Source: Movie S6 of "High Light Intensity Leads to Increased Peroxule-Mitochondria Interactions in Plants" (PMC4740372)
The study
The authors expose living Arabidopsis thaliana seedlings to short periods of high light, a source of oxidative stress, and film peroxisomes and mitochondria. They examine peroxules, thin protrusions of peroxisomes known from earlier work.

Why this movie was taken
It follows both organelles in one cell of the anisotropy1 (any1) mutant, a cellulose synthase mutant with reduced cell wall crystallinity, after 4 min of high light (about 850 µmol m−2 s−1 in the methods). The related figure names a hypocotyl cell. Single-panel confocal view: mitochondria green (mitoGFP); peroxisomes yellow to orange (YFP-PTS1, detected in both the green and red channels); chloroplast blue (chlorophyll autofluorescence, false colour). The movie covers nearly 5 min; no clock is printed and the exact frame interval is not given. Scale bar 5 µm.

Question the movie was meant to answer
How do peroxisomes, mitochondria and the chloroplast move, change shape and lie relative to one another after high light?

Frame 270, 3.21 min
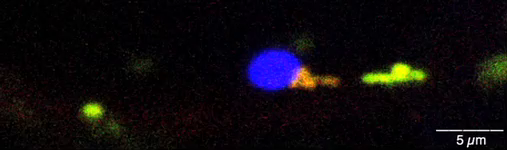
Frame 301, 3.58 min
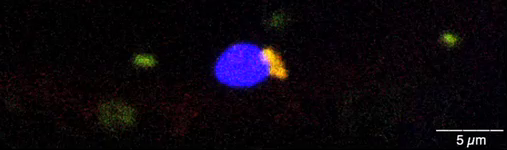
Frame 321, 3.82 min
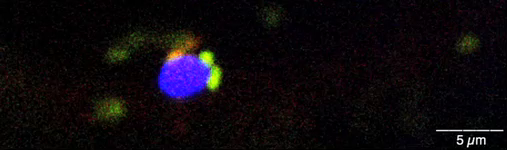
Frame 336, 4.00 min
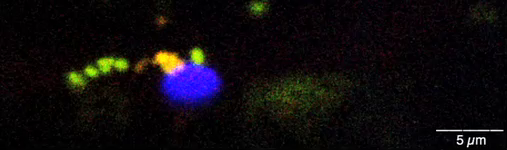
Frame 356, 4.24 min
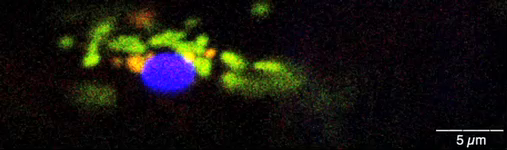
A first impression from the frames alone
The chloroplast switches from nearly parked to travelling as its peroxule is unloaded and then lost. Seen: from 0 to about 3.0 min the chloroplast drifts only about 2 µm net, toward the side to which the peroxule later points. After the mitochondrial chain leaves the peroxule tip (about 2.9–3.04 min) it reverses. After the peroxule disappears (3.57–3.58 min) it travels roughly 12 µm net by 4.95 min, about ten times its earlier net speed. Two blurred mitochondria move much less over 3.58–4.30 min, so stage drift does not explain it. The notes treat these shifts as separate small events and miss the switch. Inference: an extended peroxule engaged with mitochondria or an ER–actin strand may help moor the chloroplast, and its release may free it. Alternatively, local streaming increased and caused both the unloading and the movement. There is one transition in one cell, and later strands (3.94–4.42 min) coexist with movement, so extension alone cannot be the brake.

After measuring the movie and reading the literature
Chloroplast speeds up when its neighbour's arm retracts
In one stressed plant cell a chloroplast that had crept for three and a half minutes began travelling along the cell just as a thin arm on its attached peroxisome disappeared, but this happened only once, and another chloroplast in the same study also sped up with no arm visible, so release from a tether is not shown.

What the movie cannot test comes first. There is one switch, of one chloroplast, in one cell; no peroxule was cut, and neither ER nor actin is marked. Any cause is inference.

The switch itself is real. After correction for about 2 µm of smooth drift, the chloroplast creeps 3.8 µm to the right in three minutes (1.3 µm/min), reverses, then covers 13.1 µm to the left from frame 300 (9.1 µm/min). A fixed background feature moves no more than 2 px between windows across frames 280-391, so a stage jump is excluded there. The rise is about sevenfold in net speed, not tenfold.

The proposed mooring by the peroxule is not supported, though not refuted. When mitochondria leave, the chloroplast makes two quick steps, then slows for six. It accelerates to 166 nm/s with the peroxule still extended, one image before it is gone. That margin is thin, since early movement reached 150 nm/s. An earlier moment without in-focus mitochondria on the peroxule, around frames 95-100, gave no travel, but another, at 125-135, led into the fastest early steps. When a peroxule is visible again, steps still reach 278 nm/s, yet their median (124 nm/s, 7 images) is below that of the 5 images without one (224 nm/s), and net travel stalls for a time. These last points favour a brake, weakly.

Movie S2 offers one comparison. Its slow displacement is mostly movement of the whole field, and the background probably jumps near frame 638, so I withdraw my earlier speeds. Between frames 603 and 621, before that jump, the chloroplast moves about 49 px while the background moves at most about 12 px: about 19 µm/min, against about 1 µm/min before. No peroxule is visible. So in 1 of 1 usable case a chloroplast sped up without one. This shows that a peroxule is not required for such a switch; it does not show that a peroxule has no effect.

The best explanation is ordinary stop-and-go transport, with the peroxule retracting or swinging as the pair moves. A general rise in streaming is not seen at onset. A local ER or actin change remains possible. The late median of 0.17 µm/s is not unusual beside published means of 0.39 and 0.22 µm/s (PMC10726010).

Figure 3I of the source shows the event, cropped around the chloroplast, and the text says the peroxisome moved with the stream. The nearest idea is stromules that anchor on actin and guide chloroplasts (PMC5815851). What is left as new is one coincidence in time.

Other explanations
(a) Peroxule as brake, its loss frees the chloroplast: about 12%. For: 1 of 1 clear loss coincides within one image with faster movement; slower steps while a peroxule is re-extended. Against: prior acceleration by one image, fast steps with a peroxule present, a switch without one in S2.
(b) Shared cause, an unseen local ER or actin change moving all three organelles: about 22%. For: separation of mitochondria and first burst lie within two real images; plastid behaviour follows ER contacts elsewhere (PMC10726010). Against: no marker; about 30 s of slow movement between the two bursts. Hard to separate from the best explanation.
(c) Stage drift, jump or splice: about 1%. Excluded across the switch by checks. An unrecorded pause cannot be excluded without a clock.
(d) The peroxule leaves focus rather than retracting: possible, since the body rotates between frames 300 and 301. It would weaken (a) and does not explain the travel.

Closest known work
PMC4740372 (opened; source): same cell; reports rotation and movement with the stream, not the switch.
PMC5815851 (opened, passages): nearest idea. Stromules, chloroplast protrusions, anchor on actin and their direction correlates with chloroplast movement. Same: thin protrusion, anchoring, chloroplast movement. Differs: here the protrusion is a peroxisome's, and the first travel is away from where it pointed. Left as new: only the timing in one cell between peroxule loss and a chloroplast run.
PMC10726010 (opened, passages): mean chloroplast velocity 0.39 µm/s (epidermal) and 0.22 µm/s (sub-epidermal); the late median here, 0.17 µm/s, is not unusually fast.
PMC13680970 (opened, passages): own motors, hitchhiking or flow as ways organelles move; does not test peroxule mooring.
PMC12086157 (not opened, abstract): Chara chloroplasts detach and are carried by flow.

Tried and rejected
Withdrawn after checking: my earlier S2 figures of 3.5 and 28.5 µm/min were not drift-corrected. Most of the slow displacement is movement of the whole field, and the background probably shifts by about 116-124 px near frame 638 (weak correlation 0.27-0.28), so only frames 603-621 are used. The S1 speeds and S7 tracks were not drift-corrected either and are not used as evidence. Automatic peroxule length failed on thin peroxules, so state was scored by eye, without blinding. Blurred mitochondria were poor drift references. The frame 380 track merged two chloroplasts and was omitted. The apparent shift of a dim red band toward the chloroplast is contaminated by out-of-focus organelles. Peroxule state after frame 370 was too crowded to score.

